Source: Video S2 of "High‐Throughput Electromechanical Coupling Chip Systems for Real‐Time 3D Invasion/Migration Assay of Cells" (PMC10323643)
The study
The authors build a chip with electrodes on its glass floor that uses electrical impedance to follow cancer cells in a 3D collagen I gel, and compare its readings with confocal microscopy.

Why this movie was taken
It is part of the confocal comparison. Cells (MDA-MB-231 human breast cancer cells according to the main text; the legend does not name them) were labelled green with Cell Tracker Green CMFDA, a whole-cell dye. They were grown on the chip floor, starved of serum, then covered with 3.0 mg/ml collagen I; medium with 10% serum was added to set up a chemoattractant gradient across the gel. A title card comes first, then a single 3D reconstruction in a grid box, with x and y horizontal and z vertical. The gel itself is not labelled. Stacks cover 300 µm of depth (20× objective), taken every 30 min for 180 min; a clock is printed. How movie frames map onto these time points is not stated. Scale bar 50 µm.

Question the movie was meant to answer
How are the cells distributed in the gel, and does their position or arrangement change over time?

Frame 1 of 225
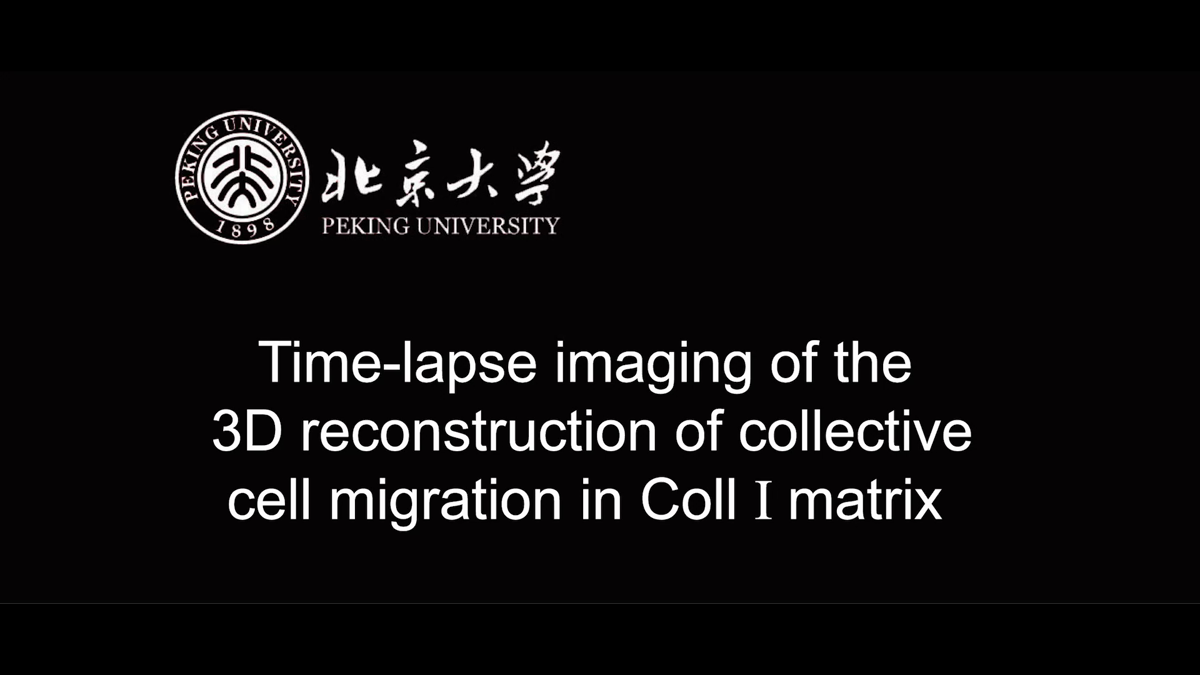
The system is a population of human breast cancer cells, probably MDA-MB-231, sitting beneath a fibrous collagen I gel that stands in for the stroma around a tumour. In other work these mesenchymal-like cells grip collagen fibres through integrins, push out actin-rich protrusions, pull with actomyosin, and either squeeze through pores or widen them with membrane-bound proteases such as MT1-MMP. At 3.0 mg/ml the mesh is probably tight enough for the nucleus to limit passage. Serum starvation should lower growth factor signalling, so that serum added afterwards can act as a directional cue, drawing cells off the chip floor and up into the gel.

CMFDA is trapped in the cytoplasm of living cells after esterases cleave it, so it will report where cell bodies are, but not the collagen, adhesions or protease activity. The test is whether cells change height or grouping over 180 min, a short window for invasion, in which slow cells might move only a few body lengths or less.

No cells are visible yet: this frame is a title card, so their starting state is unknown. It calls the migration "collective", but that needs evidence that neighbours move together, since MDA-MB-231 cells often invade singly with weak cell–cell junctions.

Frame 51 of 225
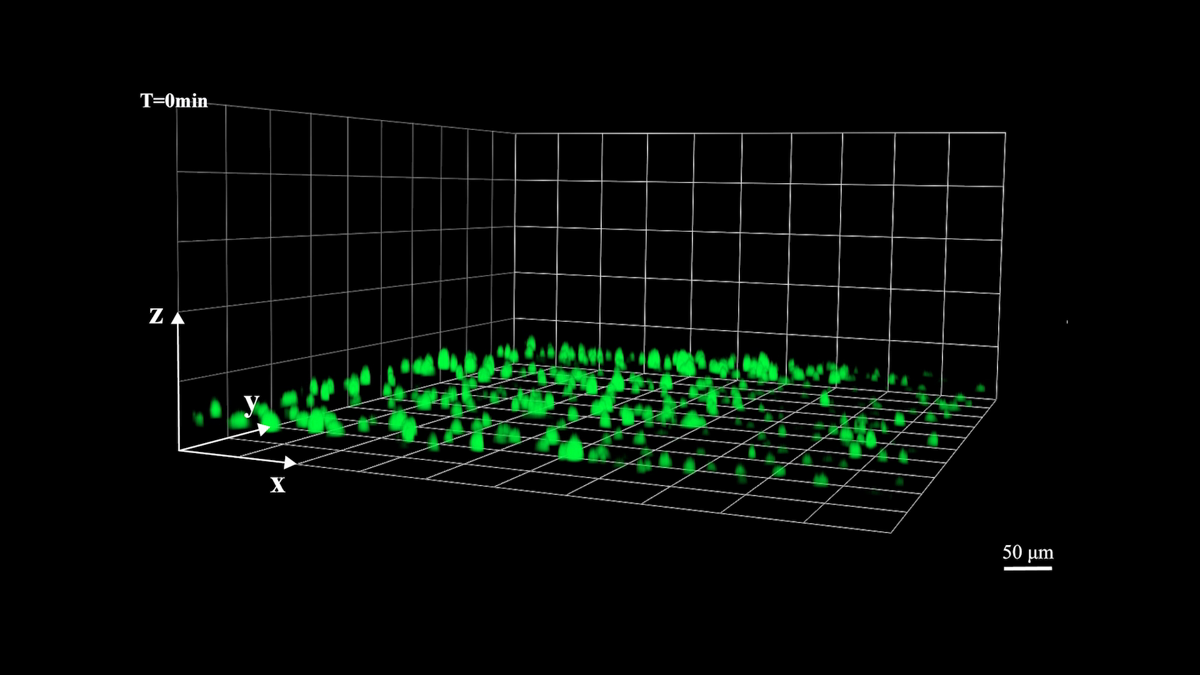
The cancer cells begin as a single layer at the base of the collagen, with none yet invading: at the 0 min time point every CMFDA-labelled body lies in a thin sheet near the bottom of the box, and the gel volume above holds no labelled cells. This fits cells that attached to the chip floor before the gel was laid over them, and it sets the baseline for judging any climb. Because the sheet sits slightly above the grid floor in places, that small offset should not be read as invasion.

Most cells are separate, with some touching in small clumps, so the layer is not a continuous epithelium-like sheet. That probably reflects seeding density and weak junctions, and gives no evidence yet for collective movement. Cells are smaller and dimmer toward the high-x side, perhaps from uneven dye loading or illumination. Their upright, domed shapes are probably stretched by poorer axial resolution, so they do not demonstrate protrusions into the collagen.

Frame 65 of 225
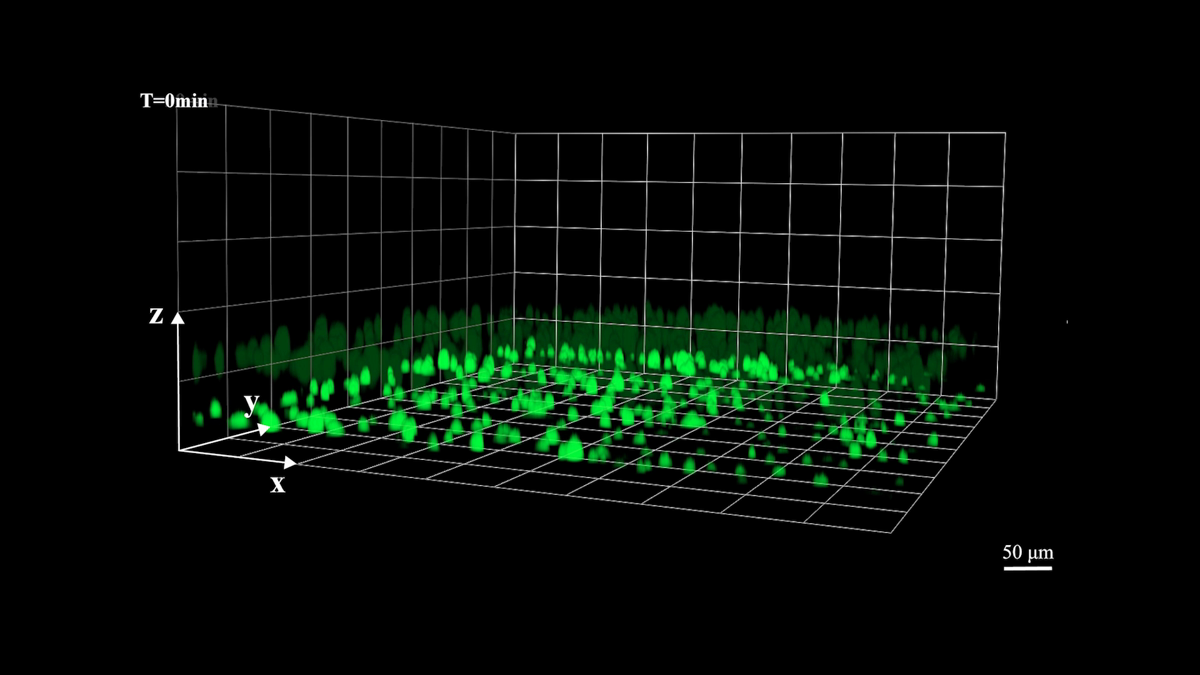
The cancer cells have not been seen moving here. The bright CMFDA-labelled bodies hold exactly their 0 min positions, while a second, faint population appears above them. The clock still reads 0 min with a second label showing faintly behind it, so this is a cross-fade between two stacks, and the faint signal should not be read as weakly stained invaders or a second cell layer.

The incoming stack, probably 30 min, suggests that labelled cells lie higher in the gel, in a taller, more crowded band, with nothing in the upper volume. If that holds, serum-drawn cells may be leaving the floor together. Yet a rise of tens of micrometres in 30 min would be fast for MDA-MB-231 cells pushing through dense collagen, and its near-uniformity could equally come from focus drift, a shifted stack origin, or gel swelling that carries cells upward. The fully resolved time point is needed to tell whether any cells stayed on the floor.

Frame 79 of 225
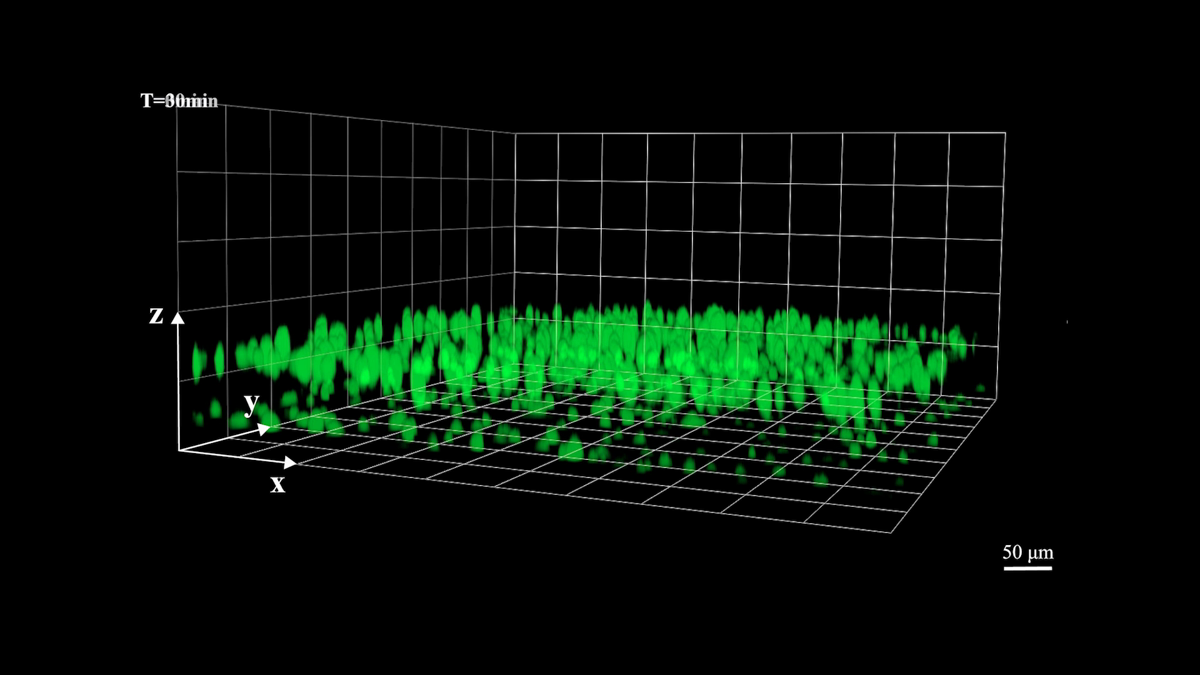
The cancer cells now have a readable 30 min state. Its stack has faded in strongly, with CMFDA-labelled bodies in a raised band roughly one grid step above their starting layer and empty gel above. The cells still on the floor are dimming in place, so they are the outgoing 0 min image, not a population left behind. No climbing is seen directly, because the fade shows only two endpoints.

The cells look taller and more closely packed, which could mean they are elongating along the serum gradient and pushing upward between collagen fibres. However, nearly all are stretched the same way, and a pair at the low-x edge reappears almost directly above its old position. Independent invaders would be expected to scatter, with leaders and laggards. So synchronized invasion remains possible, but gel swelling, cell-layer lifting or a changed stack origin, with axial blur or z-scaling adding height, explains the uniformity at least as well.

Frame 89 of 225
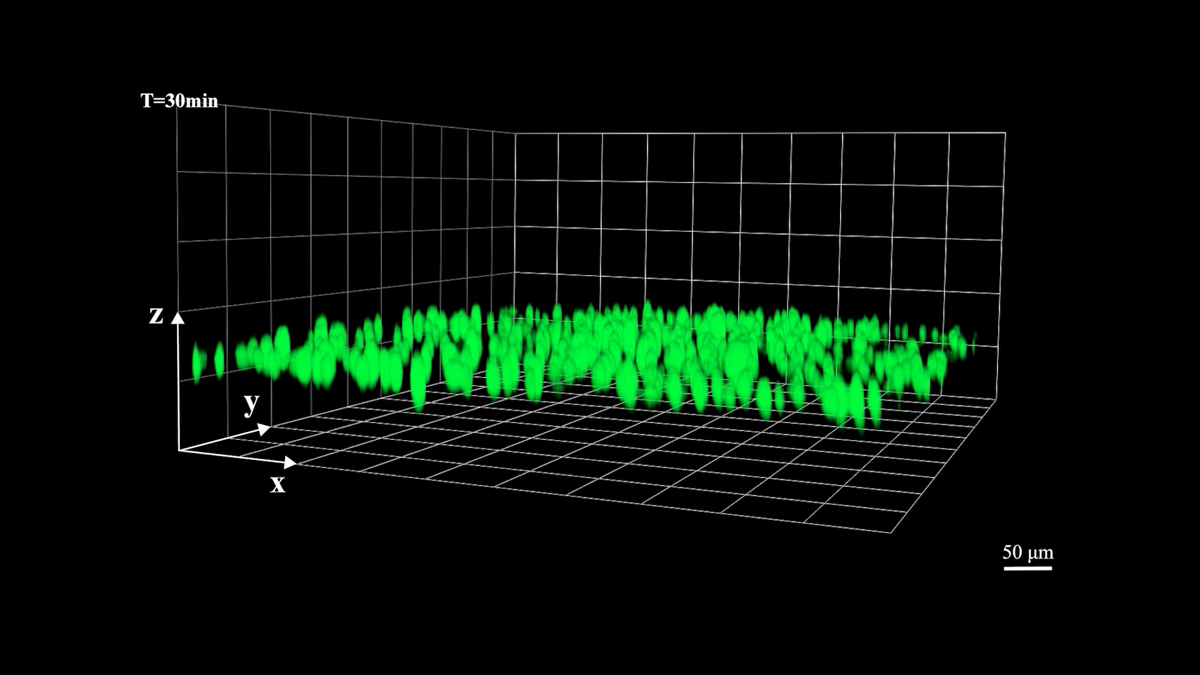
By 30 min the whole visible cancer cell population sits above its starting level. With the 0 min image gone, no CMFDA-labelled body remains on the grid floor, which answers the earlier question about stragglers. The cells did not move during this interval; the raised bodies held their places while the older image faded.

The lack of stragglers weakens the case for active invasion alone. Cells differ in adhesion, protease activity and response to serum, so some would be expected to lag on the glass, yet these form one raised layer with little spread in depth and no leaders above it. That fits the layer being lifted with the gel, or a shifted stack origin, though a synchronized serum response is not excluded.

The cells also look larger and brighter than at 0 min. Trapped dye should not increase after loading, so display or acquisition settings probably differ, making apparent elongation and crowding weak evidence for protrusion or collective movement.

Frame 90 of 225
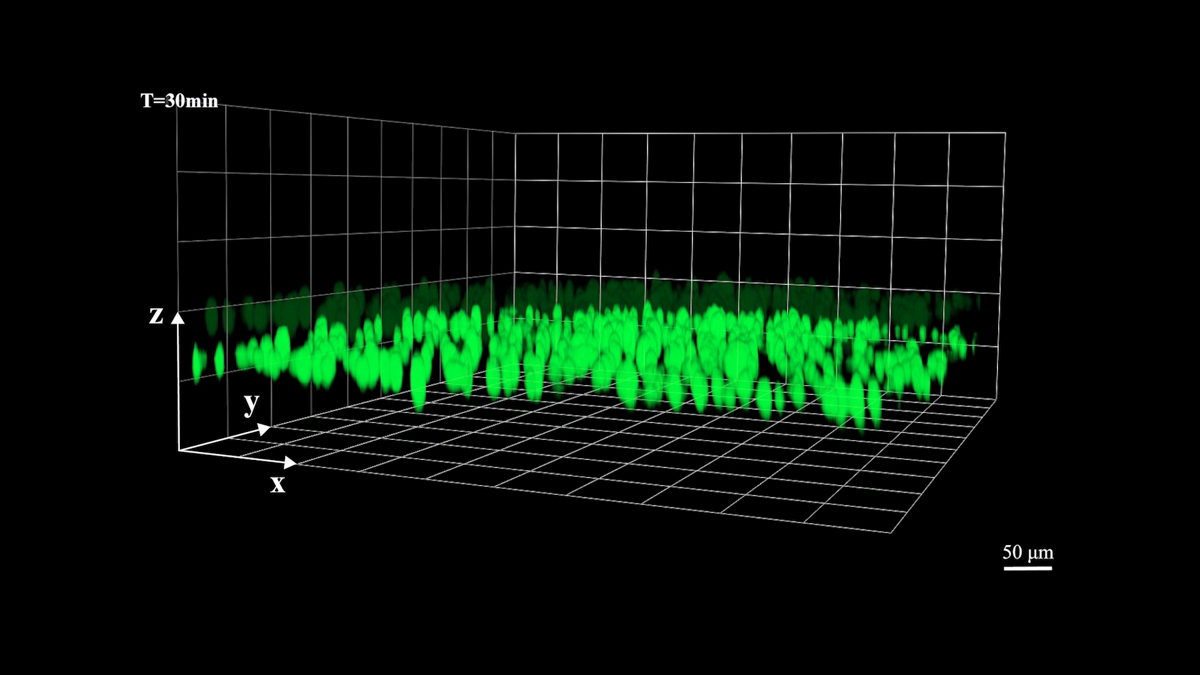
The cancer cells have not moved in this interval. The solid CMFDA-labelled bodies keep their 30 min positions, while a dim second layer appears above them under an unchanged clock, so the next stack, probably 60 min, is starting to fade in. The dim bodies are not a newly arrived group of invaders.

The incoming layer suggests another rise of roughly two-thirds of a grid step, again with no leaders in the upper gel. It also seems to preserve the cells' arrangement: the pair at the low-x edge and several peaks along the top of the layer recur higher up, with a similar small sideways offset. Cells steering separately through collagen pores would be expected to change their spacing and order. A shared displacement therefore fits gel swelling, lifting of the layer, or stage and focus drift better than individual invasion. Tightly coordinated migration remains possible, but the resolved stack must show whether neighbours truly kept their places.

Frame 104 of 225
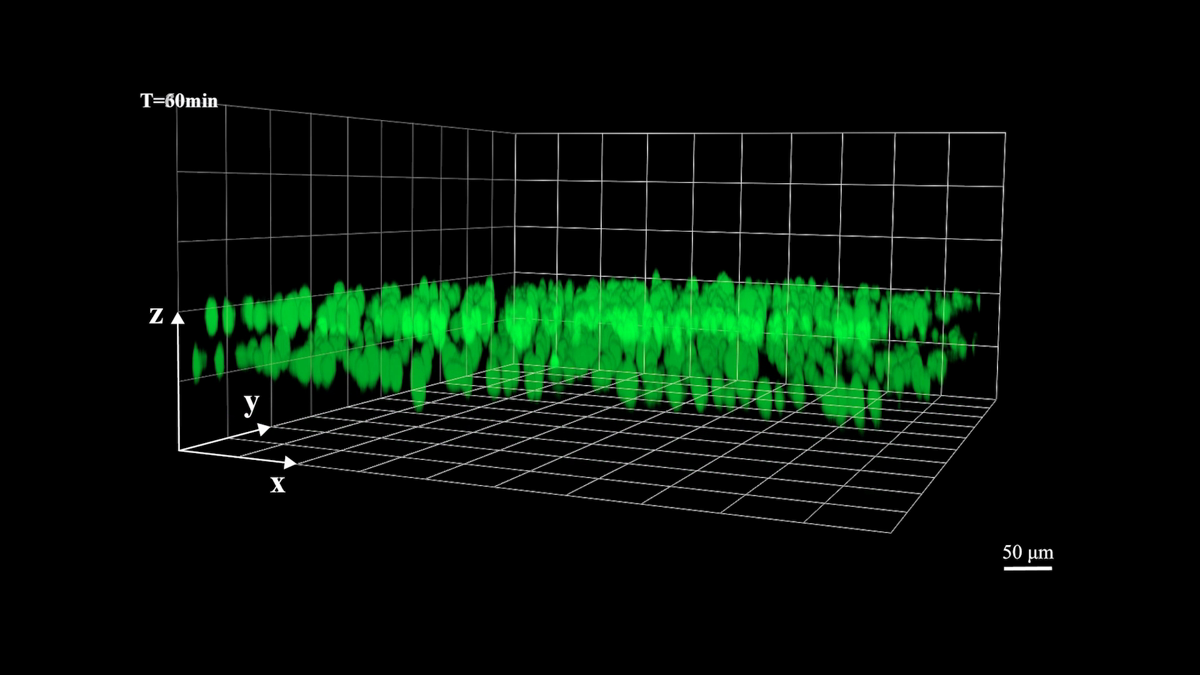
The cancer cells' 60 min state is now the stronger image, and it puts the population higher again, with no leaders in the gel above. The clock shows 30 and 60 min overprinted, so this is still a cross-fade. Nearly all the lower CMFDA-labelled bodies dim in place and are not stragglers, but one small spot near the floor at the far side stays fully bright, so it may belong to the incoming stack. The brightest middle band is where the two stacks overlap, not a zone of crowded cells.

As the upper layer clears, it supports the earlier suspicion that neighbours kept their order: the low-x pair, the gap beside it and the tallest peaks recur with a similar lift and small sideways offset. If the box spans the 300 µm stack, the rise is roughly 40 µm in 30 min. In other studies, MDA-MB-231 cells in collagen usually move more slowly, each on its own path. Shared lifting by the gel or a shifted stack therefore remains likelier than independent invasion, although tightly coordinated migration cannot be ruled out without a fixed reference in the gel or on the glass.

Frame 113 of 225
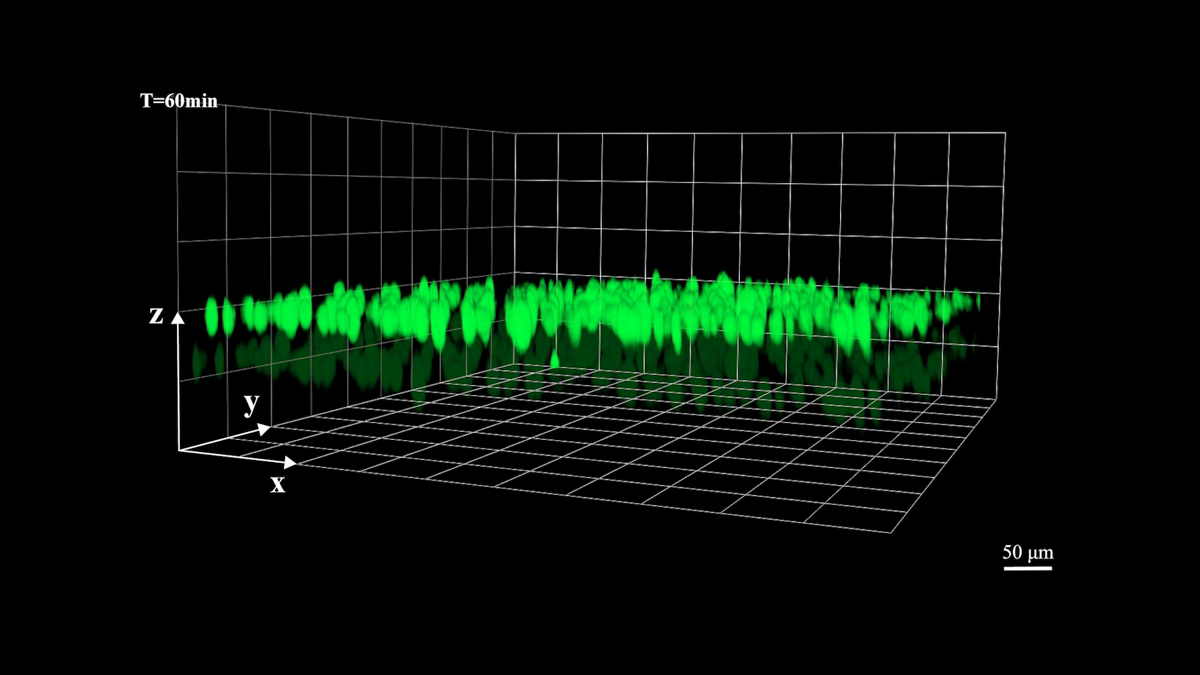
The cancer cells have settled into their 60 min state as a single raised sheet, with one exception. Nearly all the lower CMFDA-labelled bodies fade in place with the 30 min image, but the one small body beneath the layer stays bright, so it belongs to the 60 min stack and is the only candidate straggler.

This body could be a cell that gripped the matrix or glass longer, or a rounded, dying cell or shed fragment, since it is much smaller than its neighbours. A shifted stack origin would not by itself leave one object behind, but a single object of unknown identity cannot show that the rest climbed actively.

The other cells still form a crowded layer without leaders, and the gel above remains empty. The band looks thinner than at 30 min, but a higher layer is seen more edge-on in this view, so this is not good evidence that the cells flattened or compacted.

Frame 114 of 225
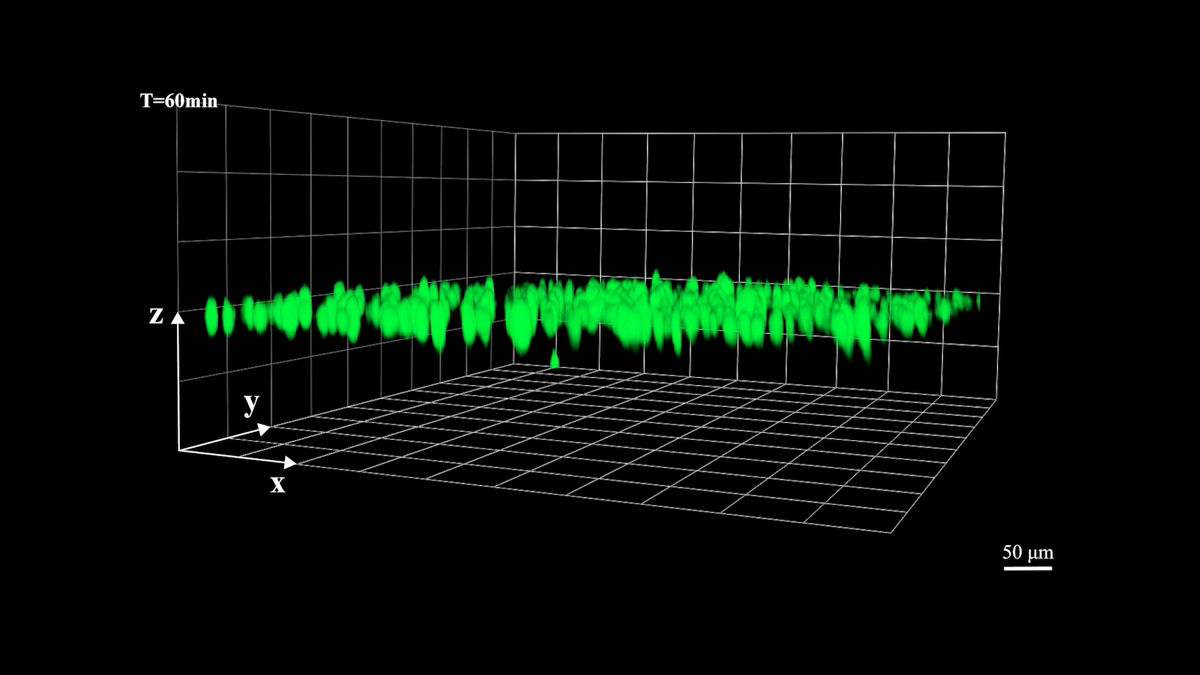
The cancer cells did not move in this interval. The last of the 30 min image has cleared, leaving the 60 min CMFDA-labelled layer unchanged in place, so its position can now be judged without overlap. The one small body beneath the layer persists, confirming that it belongs to this time point; its flat base meets the grid floor at the far side, and no other labelled cell remains there.

If the grid floor marks the glass and the box spans 300 µm, the whole layer now lies about 110 µm up, nearly two grid steps, after one hour, with unlabelled space below. Because the collagen was laid over the cells, individual invaders should have pushed into it at different rates, leaving cells spread through that space. Almost none are there. The uneven lower edge shows modest differences in depth, but the tapered lower ends are not clear trailing tails, since axial blur could draw them out. A gel peeling upward with its cells, or a shifted stack origin, still explains this more simply than invasion.

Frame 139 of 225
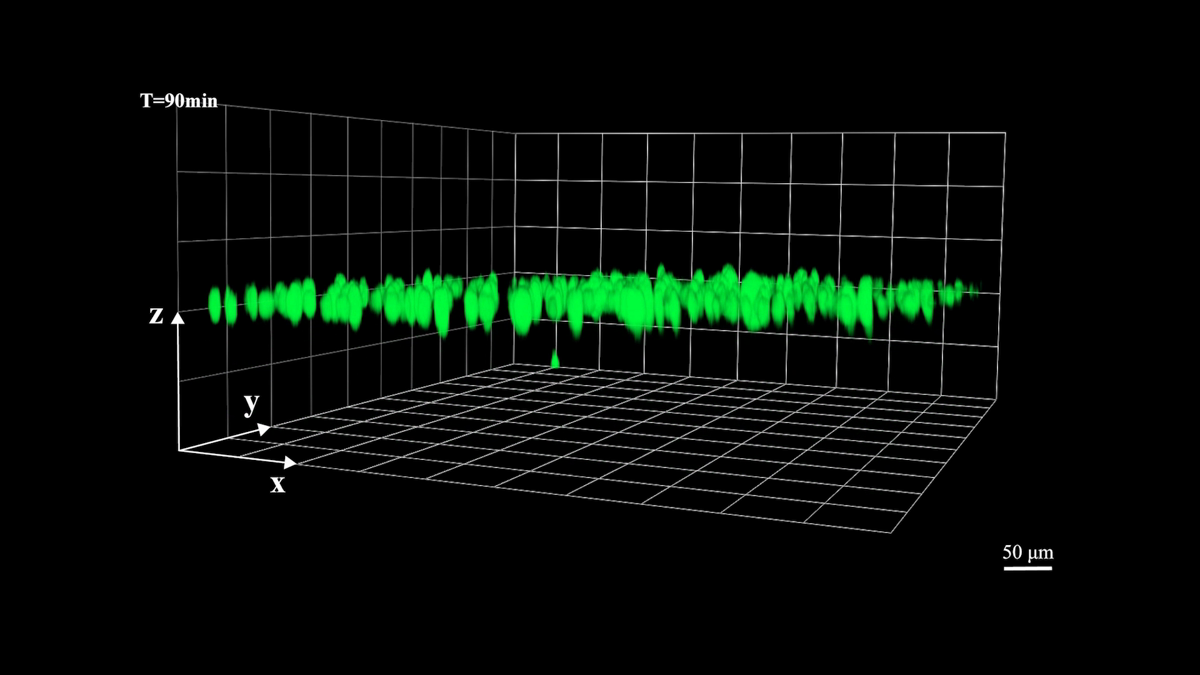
The cancer cells' rise has slowed sharply: by 90 min the CMFDA-labelled layer sits only about 10 µm higher if the box spans 300 µm, against roughly 40 µm in the previous half hour. Neighbours again keep their order, including the low-x pair and the tall peaks, and no leader has entered the upper gel. A decelerating, shared rise fits a gel that swells or lifts and then settles, though 10 µm in 30 min is also within reach of migrating cells.

The small body on the floor at the far side stays put while the layer moves, so a simple stack shift explains this step less well, provided it is a real object and not an artefact.

The layer looks thinner because its near, lower edge moves further across the view than its far, upper edge as it nears eye level. Allowing for that perspective, both edges climbed by about the same amount, and the separate low-x cells kept nearly the same height. Whole cell bodies were therefore carried up, with no sign of rears being retracted or of rounding.

